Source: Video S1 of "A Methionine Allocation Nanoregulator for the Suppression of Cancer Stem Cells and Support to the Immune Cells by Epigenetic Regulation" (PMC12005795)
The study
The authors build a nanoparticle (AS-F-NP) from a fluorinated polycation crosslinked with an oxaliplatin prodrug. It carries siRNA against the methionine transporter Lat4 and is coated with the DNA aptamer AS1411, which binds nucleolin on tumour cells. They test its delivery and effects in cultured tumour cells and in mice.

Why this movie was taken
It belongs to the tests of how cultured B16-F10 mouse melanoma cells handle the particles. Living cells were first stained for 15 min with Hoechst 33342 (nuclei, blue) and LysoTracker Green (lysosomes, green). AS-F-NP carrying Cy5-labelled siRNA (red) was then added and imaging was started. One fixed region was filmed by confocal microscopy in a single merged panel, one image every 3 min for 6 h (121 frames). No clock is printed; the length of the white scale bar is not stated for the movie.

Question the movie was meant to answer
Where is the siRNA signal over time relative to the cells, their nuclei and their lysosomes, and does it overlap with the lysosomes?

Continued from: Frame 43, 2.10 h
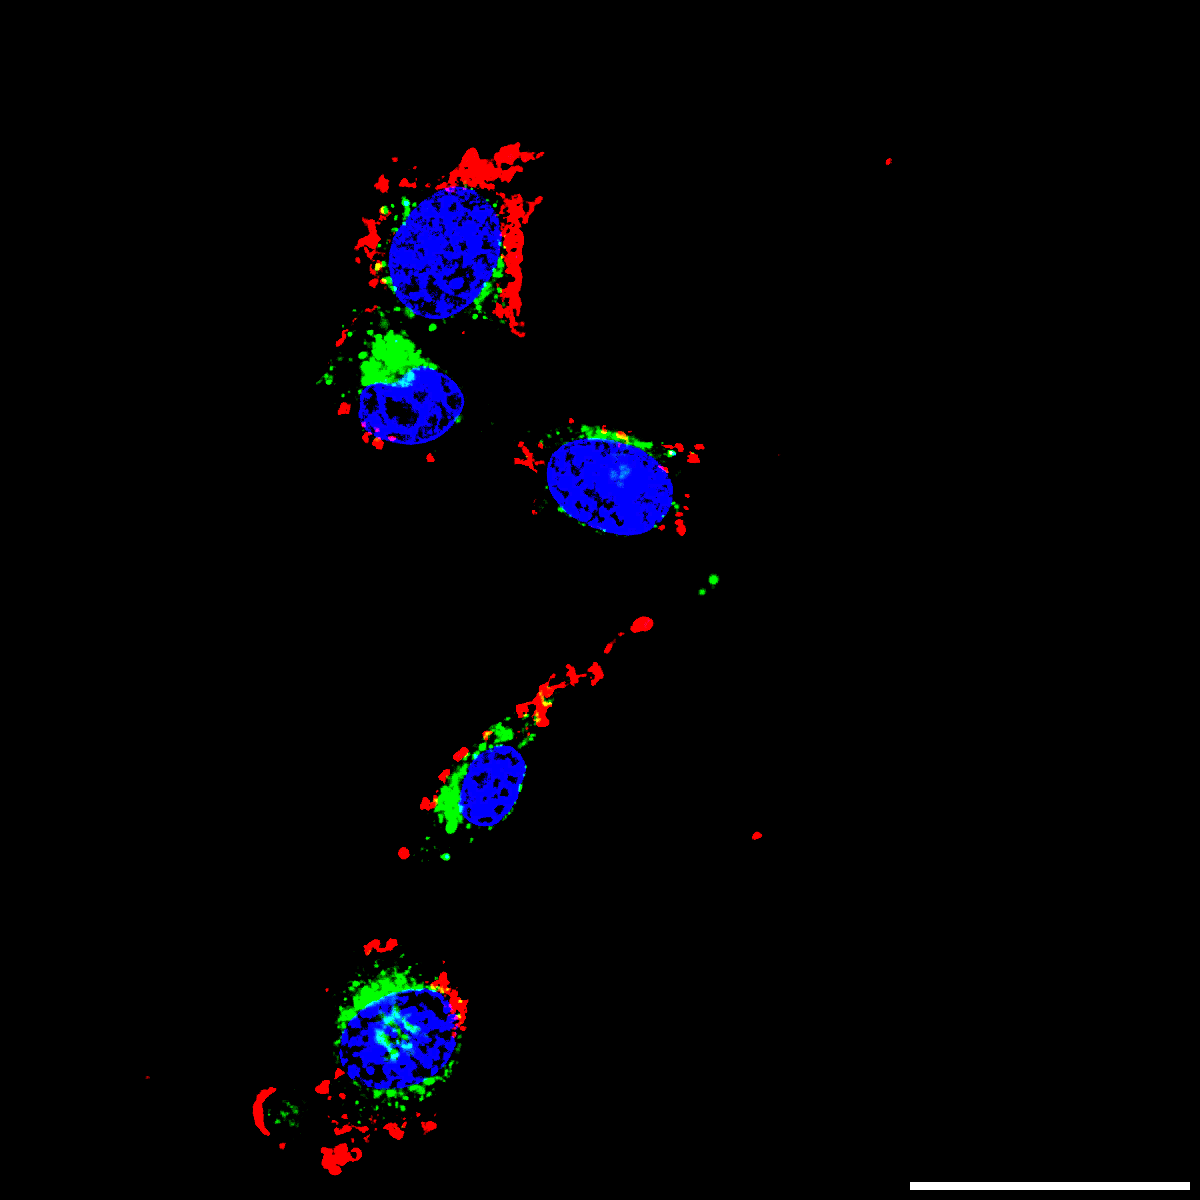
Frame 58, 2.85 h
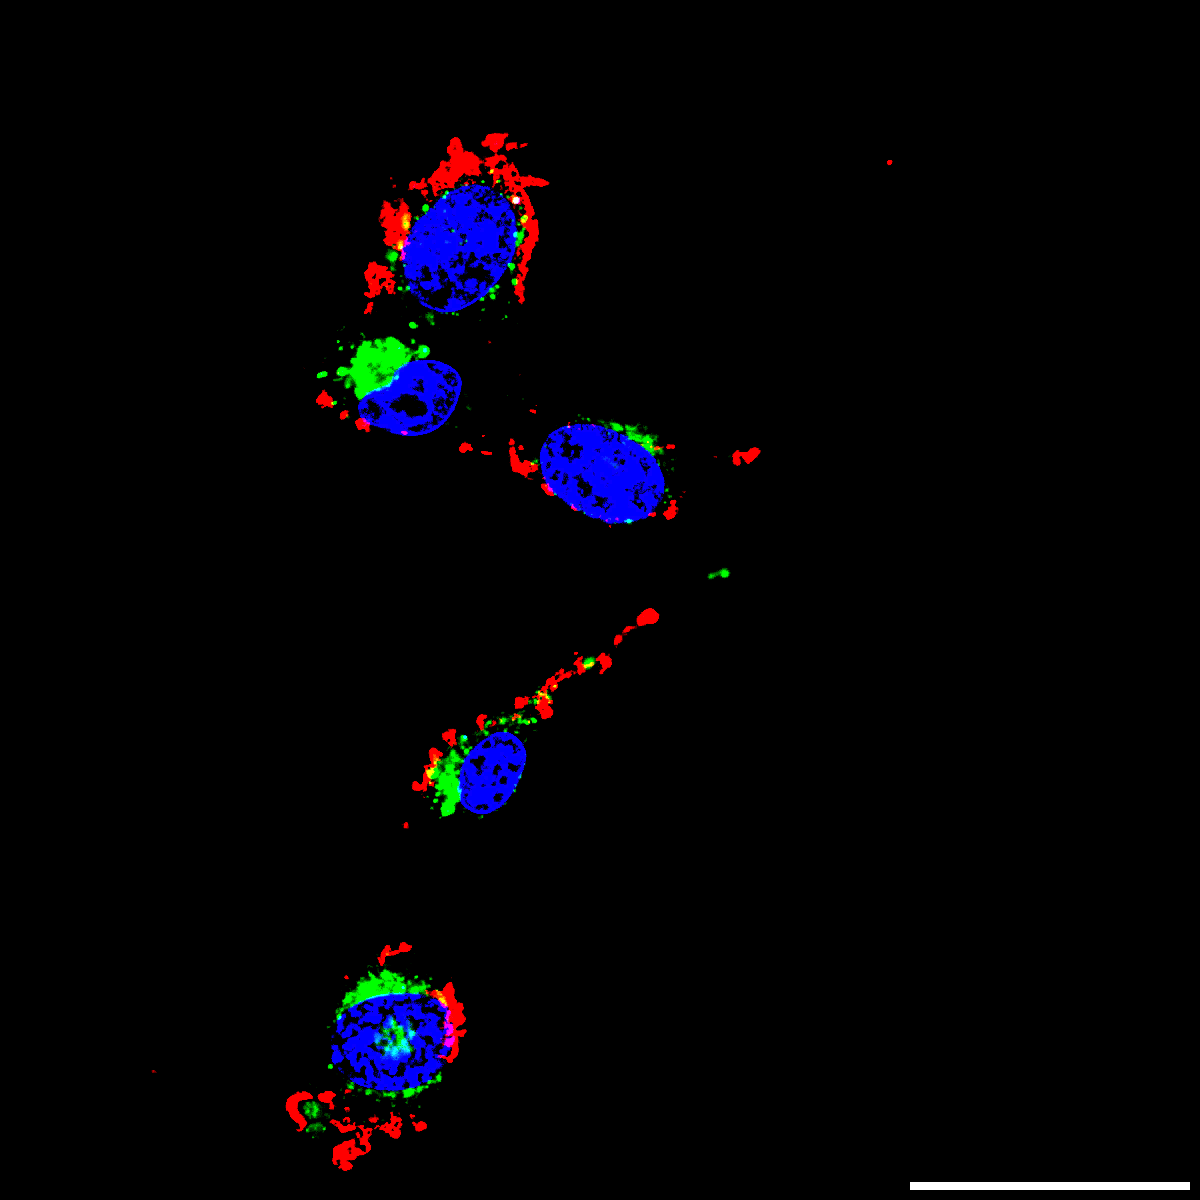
In the uppermost cell, Cy5-siRNA and acidic compartments come into closer contact. Its left-margin Cy5 coalesces into larger clumps close to the nucleus, and overlap with LysoTracker enlarges from about 2.7 h; smaller overlaps appear inside the right-hand band. This could be endocytosed cargo entering acidifying compartments. However, only about 5% of this cell's Cy5 overlaps, which is what crowding alone would give, so vesicles lying against surface-bound clumps explain it equally well.

In the spindle-shaped cell, a LysoTracker-positive vesicle appears about midway along the upper process by 2.55 h and stays with an almost stationary Cy5 clump, as if acidic vesicles are reaching the cargo, or endosomes there are acidifying.

The right middle cell loses its rim overlap by about 2.7 h. LysoTracker over its nucleus brightens, then fades again, favouring vertical movement or focus over escape.

The lowermost cell builds a Cy5 crescent along its right flank that partly overlaps the nucleus, probably above or below it. Its curved Cy5 patch and enclosed acidic speckles move inward together, mostly between about 2.3 and 2.7 h, suggesting retraction of a cell extension. Cluster cores remain largely Cy5-free.

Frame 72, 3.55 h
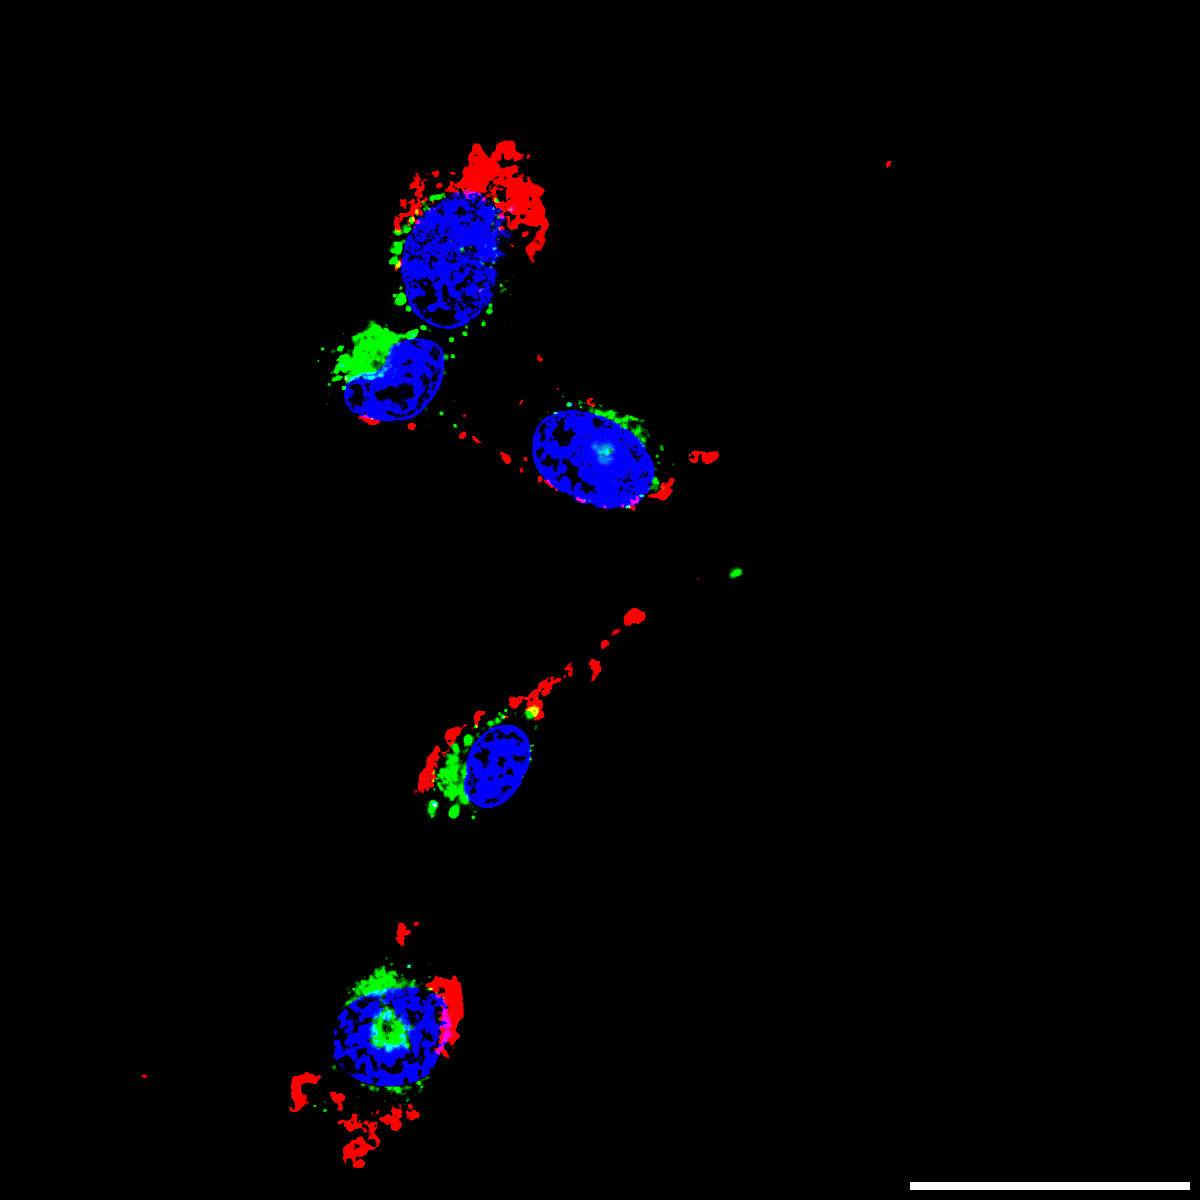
One acidic compartment evidently meets Cy5-siRNA far from the nucleus and then travels inward. In the spindle-shaped cell, the LysoTracker-positive vesicle midway along the upper process lingers until about 3.1 h, then moves about three-quarters of a nuclear length toward the cell body, fast at first and slowing by 3.4 h. By then Cy5 fills more than four-fifths of it, the clearest double labelling so far, while the outer clumps barely shift. That fits retrograde transport of an endosome carrying siRNA, though it might instead be lying over bound clumps.

The uppermost cell reaches its widest overlap at its margins around 2.95–3.25 h. Its left-side Cy5 then thins, leaving mostly Cy5-free acidic vesicles, while label consolidates into a cap at the upper right. Across all cells, Cy5-positive area stops growing and falls by about a fifth between 3.2 and 3.55 h. Redistribution, shedding, bleaching or focus could explain this; no diffuse cytosolic Cy5 appears, but the display is clipped to black and could hide it.

The left middle cell's nucleus closes on the uppermost cell's. LysoTracker over the right middle nucleus keeps flickering, again favouring focus. In the lowermost cell, a gap opens in the Hoechst signal beneath the LysoTracker patch by 3.55 h, as if lysosomes occupy a nuclear indentation. Cluster cores remain largely Cy5-free.

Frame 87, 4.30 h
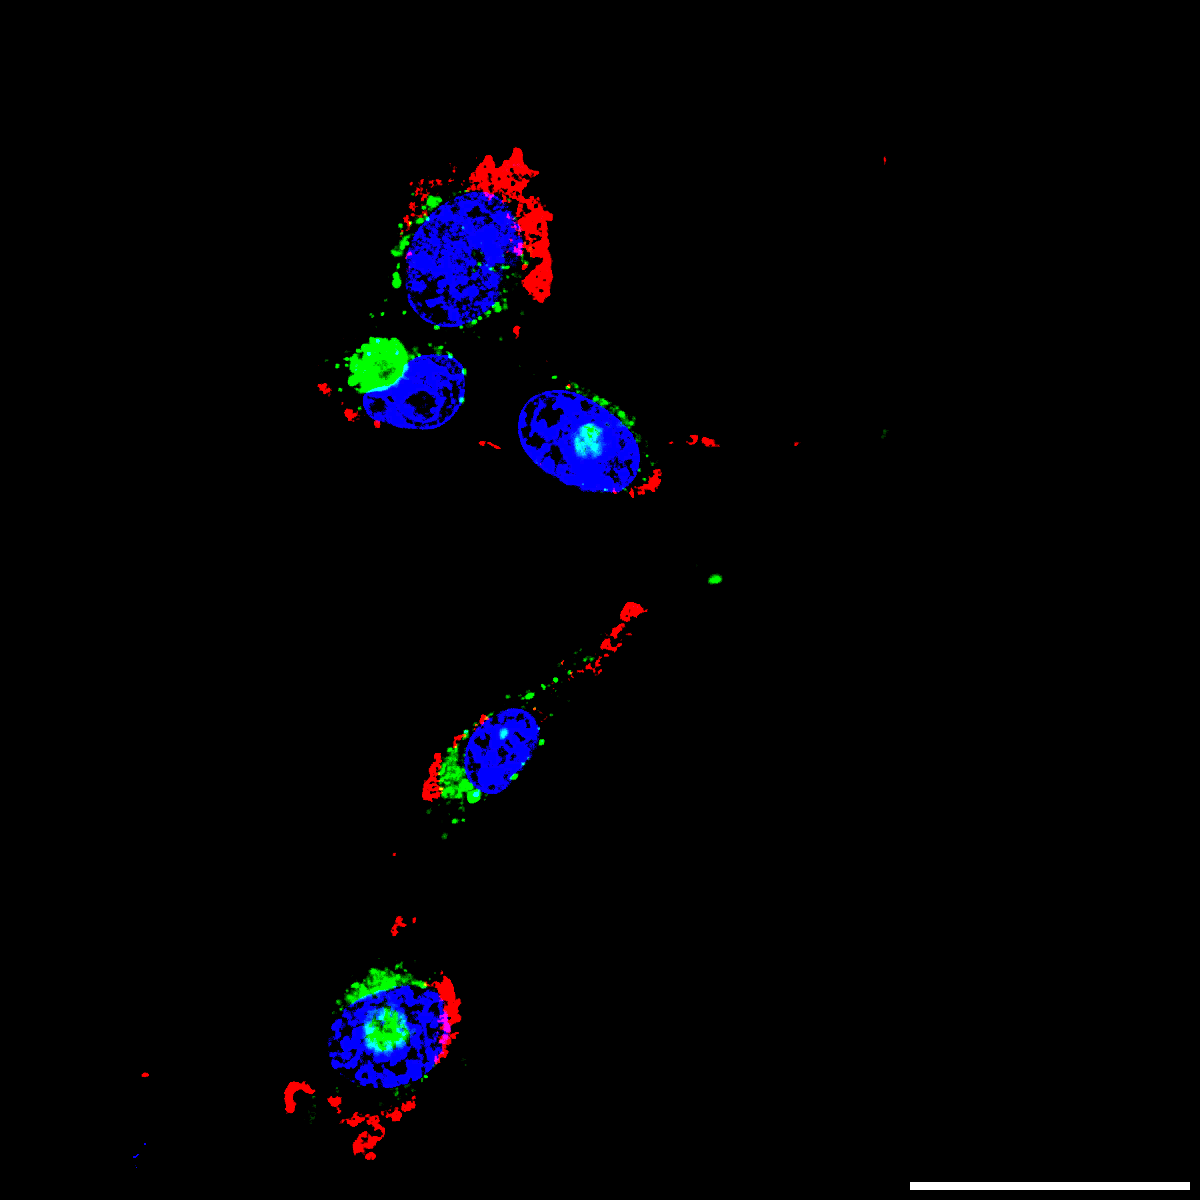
Cells go on losing detectable Cy5-siRNA, and its meetings with acidic compartments stay brief. Cy5-positive area falls by about another fifth, most clearly in the lower two and right middle cells, while LysoTracker-positive area holds steady and overlap does not grow. The label is therefore not visibly accumulating in lysosomes. In the spindle-shaped cell, the doubly labelled spot at the base of the upper process varies but is still evident at 4.2 h; by 4.3 h a string of nearly Cy5-free acidic vesicles occupies that stretch, while the outer clumps hold their place. Vesicle sorting or movement out of focus could cause this; escape is not shown.

The uppermost cell repeats brief overlaps at its margins, most clearly at about 3.75 and 4.05 h, yet retains its large upper-right Cy5 cap.

The left middle cell stops approaching its neighbour, and its acidic cluster rounds up in a concavity of the nucleus. In the lowermost cell, Hoechst beneath the LysoTracker patch drops to about half that of the surrounding nucleus, so these lysosomes probably fill a deep indentation. In the right middle cell, Hoechst is undiminished there, so its lysosomes more likely lie above or below the nucleus. A small LysoTracker spot also appears over the spindle-shaped cell's nucleus from about 4.15 h. Cluster cores remain largely Cy5-free.

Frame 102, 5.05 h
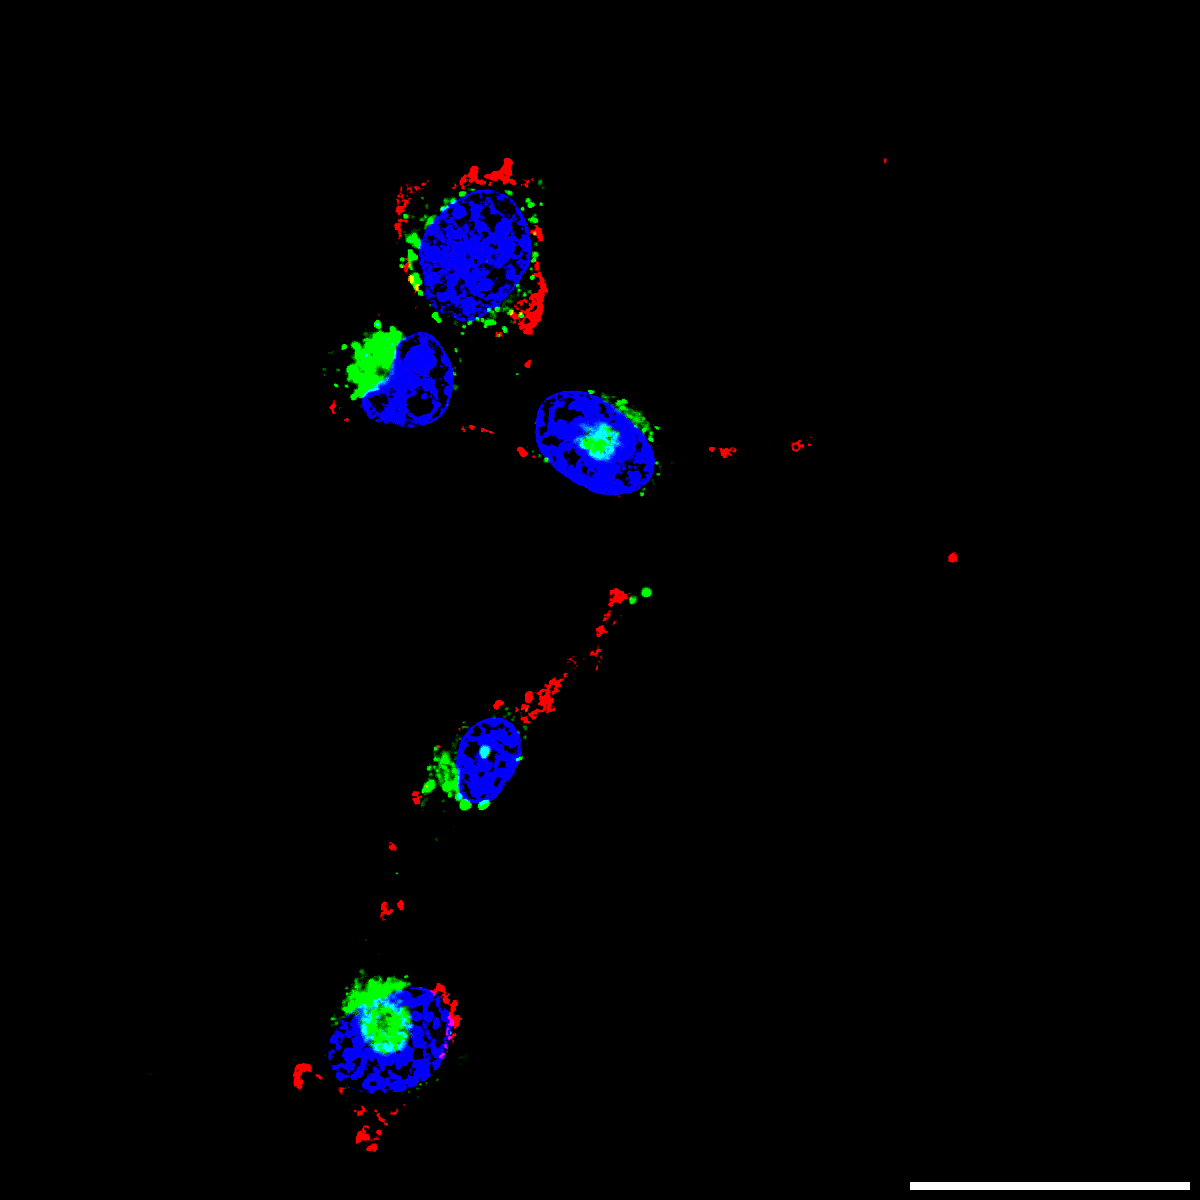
Cells are losing or redistributing peripheral Cy5-siRNA without matching accumulation in lysosomes. Cy5-positive area falls by about another third, to less than half its level at 3.2 h. The uppermost cell keeps its upper-right cap until about 4.7 h; the cap then thins and splits into a top patch and a lower-right clump. Meanwhile, acidic vesicles encircle more of its nucleus, with small overlaps at the lower right by 4.9 h and the left margin by 5.05 h. Some cargo is probably entering endosomes, but shedding, bleaching or a focal shift could also remove Cy5. LysoTracker-positive area does not fall with it, so loss of focus across the field is an unlikely sole cause. No diffuse cytosolic signal appears, although dispersed siRNA might be too dim to detect.

The spindle-shaped cell alternates between acidic vesicles and Cy5 clumps at the base of its upper process, ending Cy5-rich, so contact there remains transient. Acidic bodies beyond the process tip approach and settle beside its Cy5 clump without merging.

In the lowermost cell, the LysoTracker patch again joins the perinuclear cluster across the nuclear edge and still fills a Hoechst-poor gap, supporting one cluster pressed into the nucleus. In the right middle cell, Hoechst begins to thin beneath its patch. Cluster cores remain largely Cy5-free.

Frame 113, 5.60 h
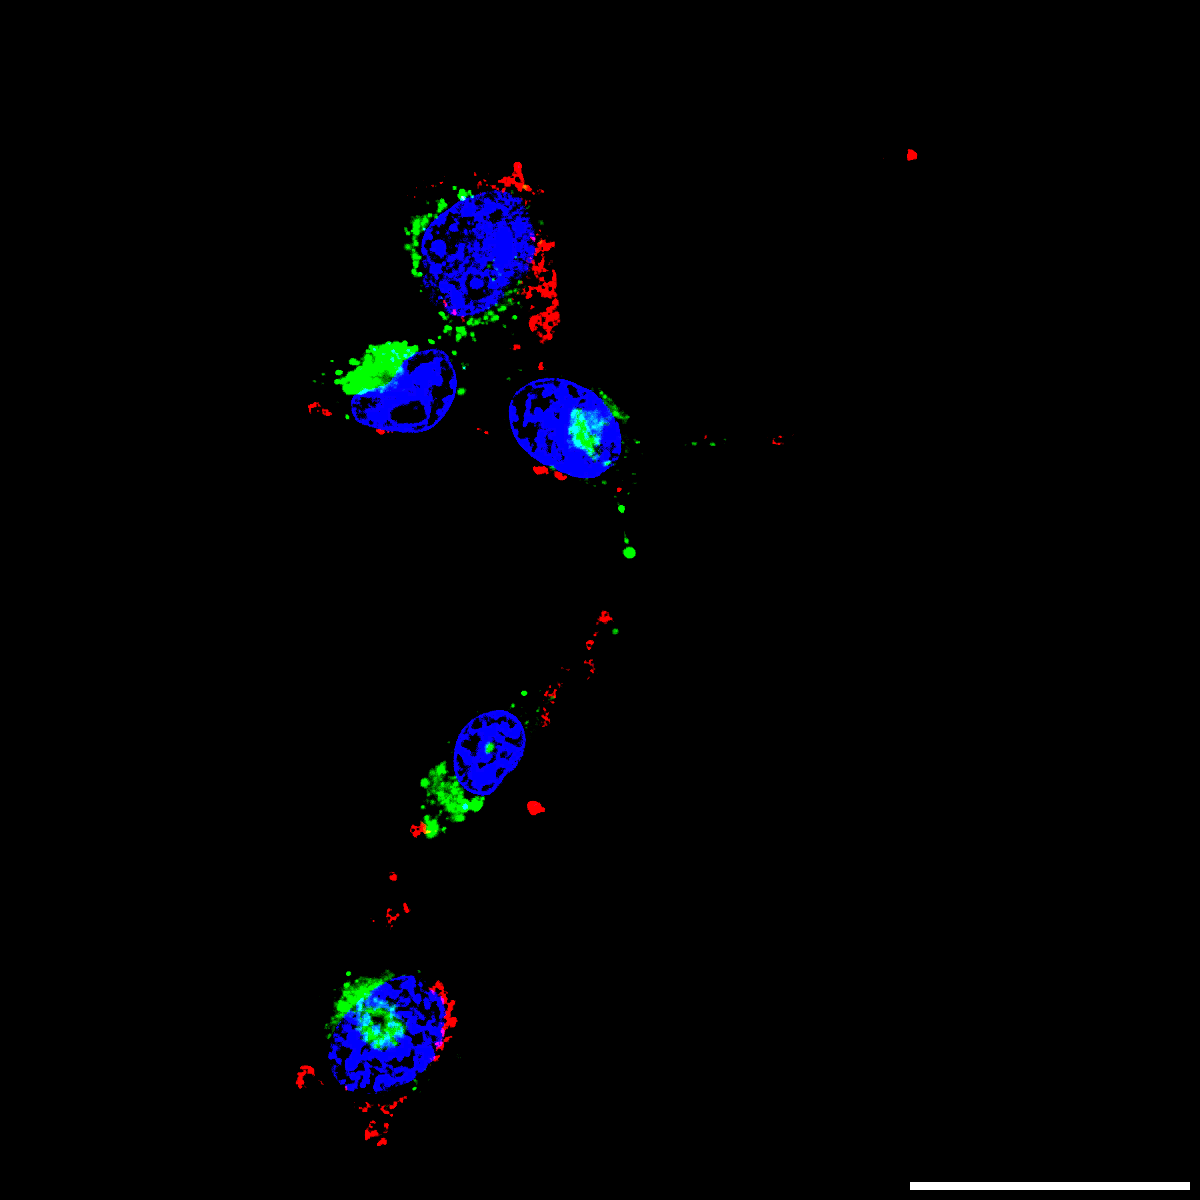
Cells are keeping Cy5-siRNA and acidic compartments apart more clearly than they are joining them, and less than a third of the Cy5-positive area present at 3.2 h remains. In the uppermost cell, the left-margin overlap is lost by about 5.3 h and most Cy5 there then disappears. Acidic vesicles remain along the left and lower sides, while Cy5 stretches down the right flank. Redistribution probably contributes, but shedding, bleaching or focus could remove the left-hand label.

The right middle cell shifts its nucleus toward its neighbours, mainly after 5.5 h, with the LysoTracker patch now off-centre on the trailing side. Hoechst beneath this patch drops to about 60% of the surrounding level at about 5.3 h and partly recovers by 5.6 h, so lysosomes here too seem to press into the nucleus, at a depth the section only sometimes reaches. From 5.4 h, acidic bodies line up between this cell and the spindle-shaped cell's upper process. The largest moves away from the process tip as the tip's Cy5 clump draws back, so those bodies probably belong to a thin extension of the right middle cell.

A Cy5 aggregate crosses bare substrate to the spindle-shaped cell's side from about 5.3 h. Cells can still meet new cargo, and its brightness shows that fresh label is still readily detected. Cluster cores remain largely Cy5-free.

